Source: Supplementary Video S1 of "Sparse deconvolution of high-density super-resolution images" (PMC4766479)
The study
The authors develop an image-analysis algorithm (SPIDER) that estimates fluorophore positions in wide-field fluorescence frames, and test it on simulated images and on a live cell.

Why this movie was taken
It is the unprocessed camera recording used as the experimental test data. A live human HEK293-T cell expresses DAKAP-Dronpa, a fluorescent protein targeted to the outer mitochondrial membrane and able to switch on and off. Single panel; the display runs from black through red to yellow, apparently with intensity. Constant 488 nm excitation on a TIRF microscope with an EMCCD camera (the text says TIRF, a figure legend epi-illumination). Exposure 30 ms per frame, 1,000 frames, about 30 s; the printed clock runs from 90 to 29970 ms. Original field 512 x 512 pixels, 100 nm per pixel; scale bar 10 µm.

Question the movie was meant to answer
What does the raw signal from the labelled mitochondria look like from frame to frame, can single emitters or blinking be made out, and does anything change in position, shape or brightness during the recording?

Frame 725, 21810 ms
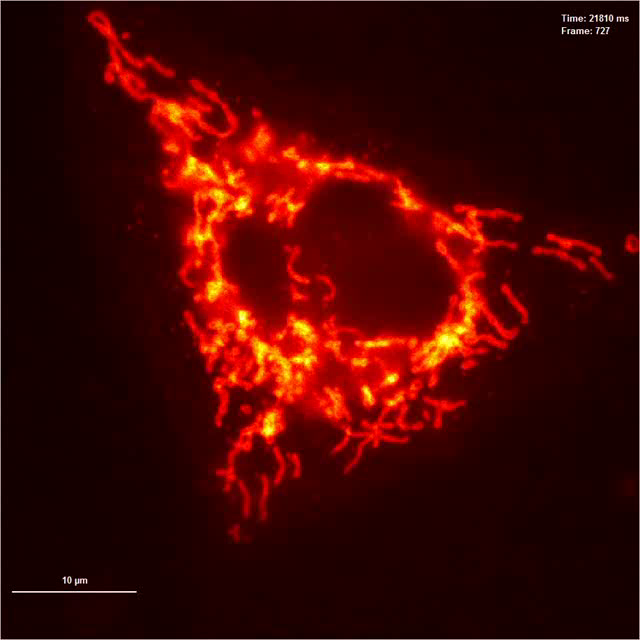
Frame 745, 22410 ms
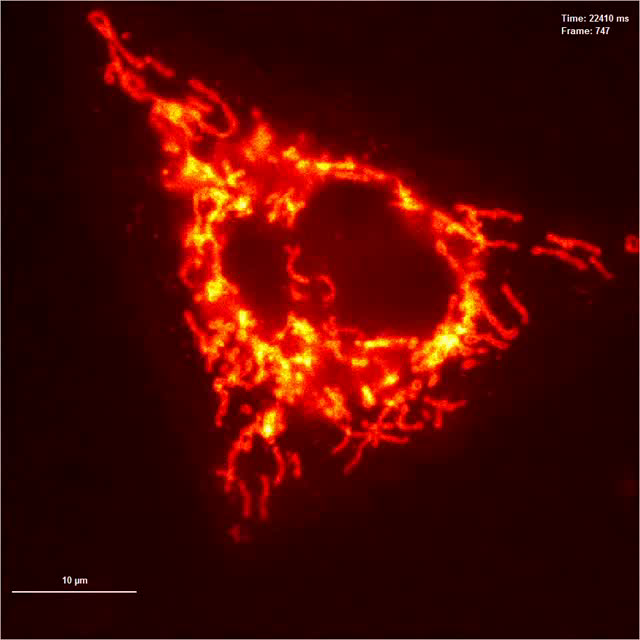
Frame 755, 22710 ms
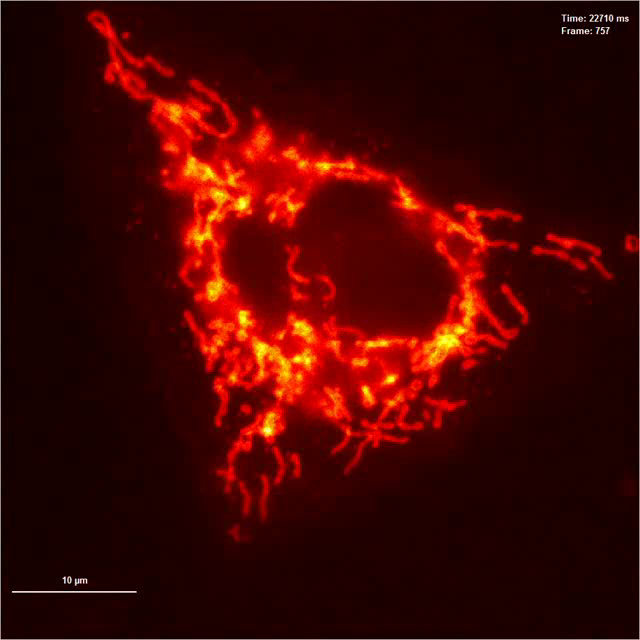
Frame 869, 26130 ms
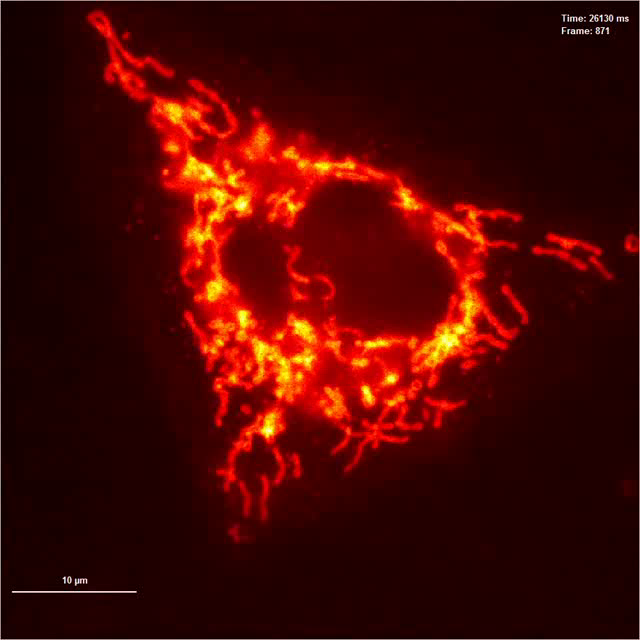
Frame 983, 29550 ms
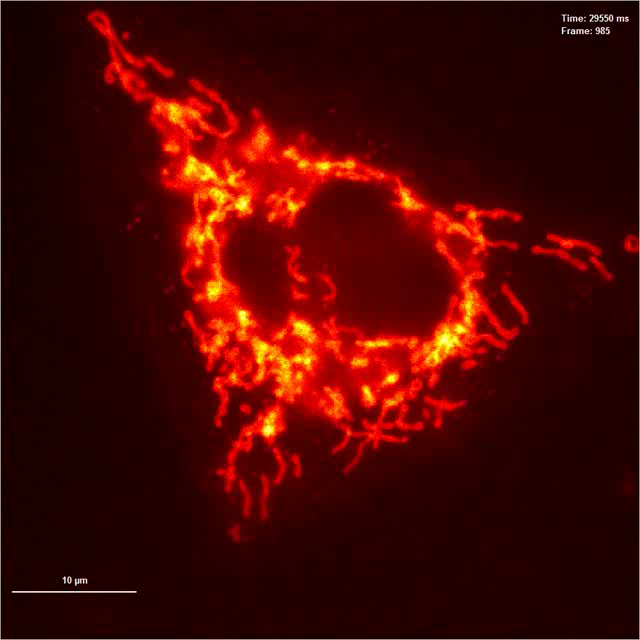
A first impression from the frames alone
Two mitochondria approach, stay nearly end to end for several seconds, then withdraw without clearly fusing. Seen: the left tubule's arm and the hook are separate early on. They lie closer by about frames 683-725 and look almost continuous at frames 826, 854, 869, 883 and 911. They are apart again by 983, with the left tubule shorter. Established: outer-membrane tethering by mitofusins precedes fusion, and transient contacts without lasting fusion are known. Inference: this could be a tether or transient-fusion encounter that failed or resolved, caught at 30 ms per frame over an uncluttered background. It could also be chance end-to-end proximity, because the smallest gap is near the diffraction limit.

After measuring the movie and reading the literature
Two mitochondria near each other, no visible contact
In one cell, two mitochondrial ends move roughly 0.4 micrometres closer and then draw back, but a dark gap remains in all 499 decoded frames and the faint light in it is close to what blur alone would give, so the movie gives no evidence of contact or fusion.

Contact itself cannot be tested in this video: a single focal plane, no matrix marker, compressed frames and edge blur of about 350 nm full width. What follows concerns one pair in one cell.

Two short mitochondria lie over the dark, probably nuclear, area. The first reader saw the right-pointing end of one approach the hooked end of the other, stay nearly end to end, then withdraw, and suggested a tether or failed fusion.

The movement is real. The gap at 30% of peak brightness narrows from 770 nm (frames 500-600) to 363 nm (820-860), then widens to 888 nm (980-998); at half height, 1098, 659 and 1275 nm. The whole field shifts by no more than 13 nm. Light between the ends rises from about 12 to 32 units and falls to 7, while a neighbouring control gap stays at 0.5-3.4.

The near contact is not supported. A dip separates the ends in 499 of 499 decoded frames; the saddle reaches at most 31% of the weaker flank. Two controls bear on this. Sliding the real hook onto the arm lifts the ratio from 0.17 to 0.43 after 240 nm and to 1.03 after 960 nm, so closing would have been seen. Moving the two separate early tubules to the same spacing, with no bridge added, gives 0.14-0.16 against 0.17 observed. Blur therefore explains nearly all of the light in the gap.

Nor do the ends move like a tethered pair. The arm stood almost as far out at frames 100-200, drew back and came out again. At the end the hook leaves first, from about 860, the arm from about 935. The left tubule then kinks, so its shorter look is partly bending.

Against this reading: the gap light is local and slightly above most blur-only composites; one rejected fit gave a 269 nm gap and ratios up to 0.56 during the approach, though 0.63 when the ends were plainly apart; and the arm moves more than most of 89 roughly measured ends.

I infer independent movement of two free ends (about 80%); their driving force is untested. Contact by an undetected tip remains possible (about 10%).

The paper does not discuss this pair. Its averages show it apart (Fig. 4a), and Figs 4b, 5, S4, S5 and Video S2 show another region. Mitochondria meeting and parting is already described (PMC3359327). Nothing here is new.

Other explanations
(1) Tether or membrane contact through a dim, thin or out-of-focus end: about 10%. For: gap light peaks during the closest seconds; the hook end tapers; effective edge blur here is sigma about 150 nm, FWHM about 350 nm, so a 300 nm threshold gap is at this video's resolution limit. Against: blur alone nearly accounts for the light; no joint pull or recoil seen. Direct test (raw frames or localisation, 3D, mitofusin loss) cannot be run here. 
(2) Transient (kiss-and-run) fusion: about 2%. Against: no continuous outline in 499 of 499 frames. Content exchange untestable, no matrix marker. 
(3) Display, codec or focus change as the whole effect: about 5%. For: block edges near the tips, auto-scaled display, rising background. Against: control gap flat, field stable to 13 nm. 
(4) Different heights or local cytoplasmic or nuclear movement as sole cause: about 3%; one focal plane cannot exclude it as a contributor.

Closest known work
Nearest, PMC3359327 (opened in passages): whole-cell tracking of mitochondrial fusion and fission in HeLa and MEF cells, including fusion then fission ('kiss and run'), with contact checked in 3D. Same: two mitochondria come together and part. Differs: real merging; here a gap persists in one pair. Nothing is left as new. PMC3981180 (opened in passages): coupling between contiguous mitochondria without matrix mixing; cites the earlier kiss-and-run report (Liu et al. 2009, not opened). Differs: contiguous mitochondria with functional probes. PMC10432850 (abstract only): NME3 at the interface of closely positioned mitochondria; a molecular tether, not tested here. PMC10184899 (listing only): MitoTNT, 4D tracking of mitochondrial motion, fusion and fission.

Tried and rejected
Least-path gap tracing: coarse, once rerouted through the lower tubules. Blurred-edge fit: hook shoulder makes tip and flank noisy (single-fit minimum 269 nm; ratio 0.63 when plainly apart). Richardson-Lucy deconvolution: amplifies codec blocks; no clear bridge, not relied on. Automatic survey of 89 free ends: noisy, used only as a rough scale. Six literature searches found no paper on just this; weak evidence, as only titles and abstracts are searched.

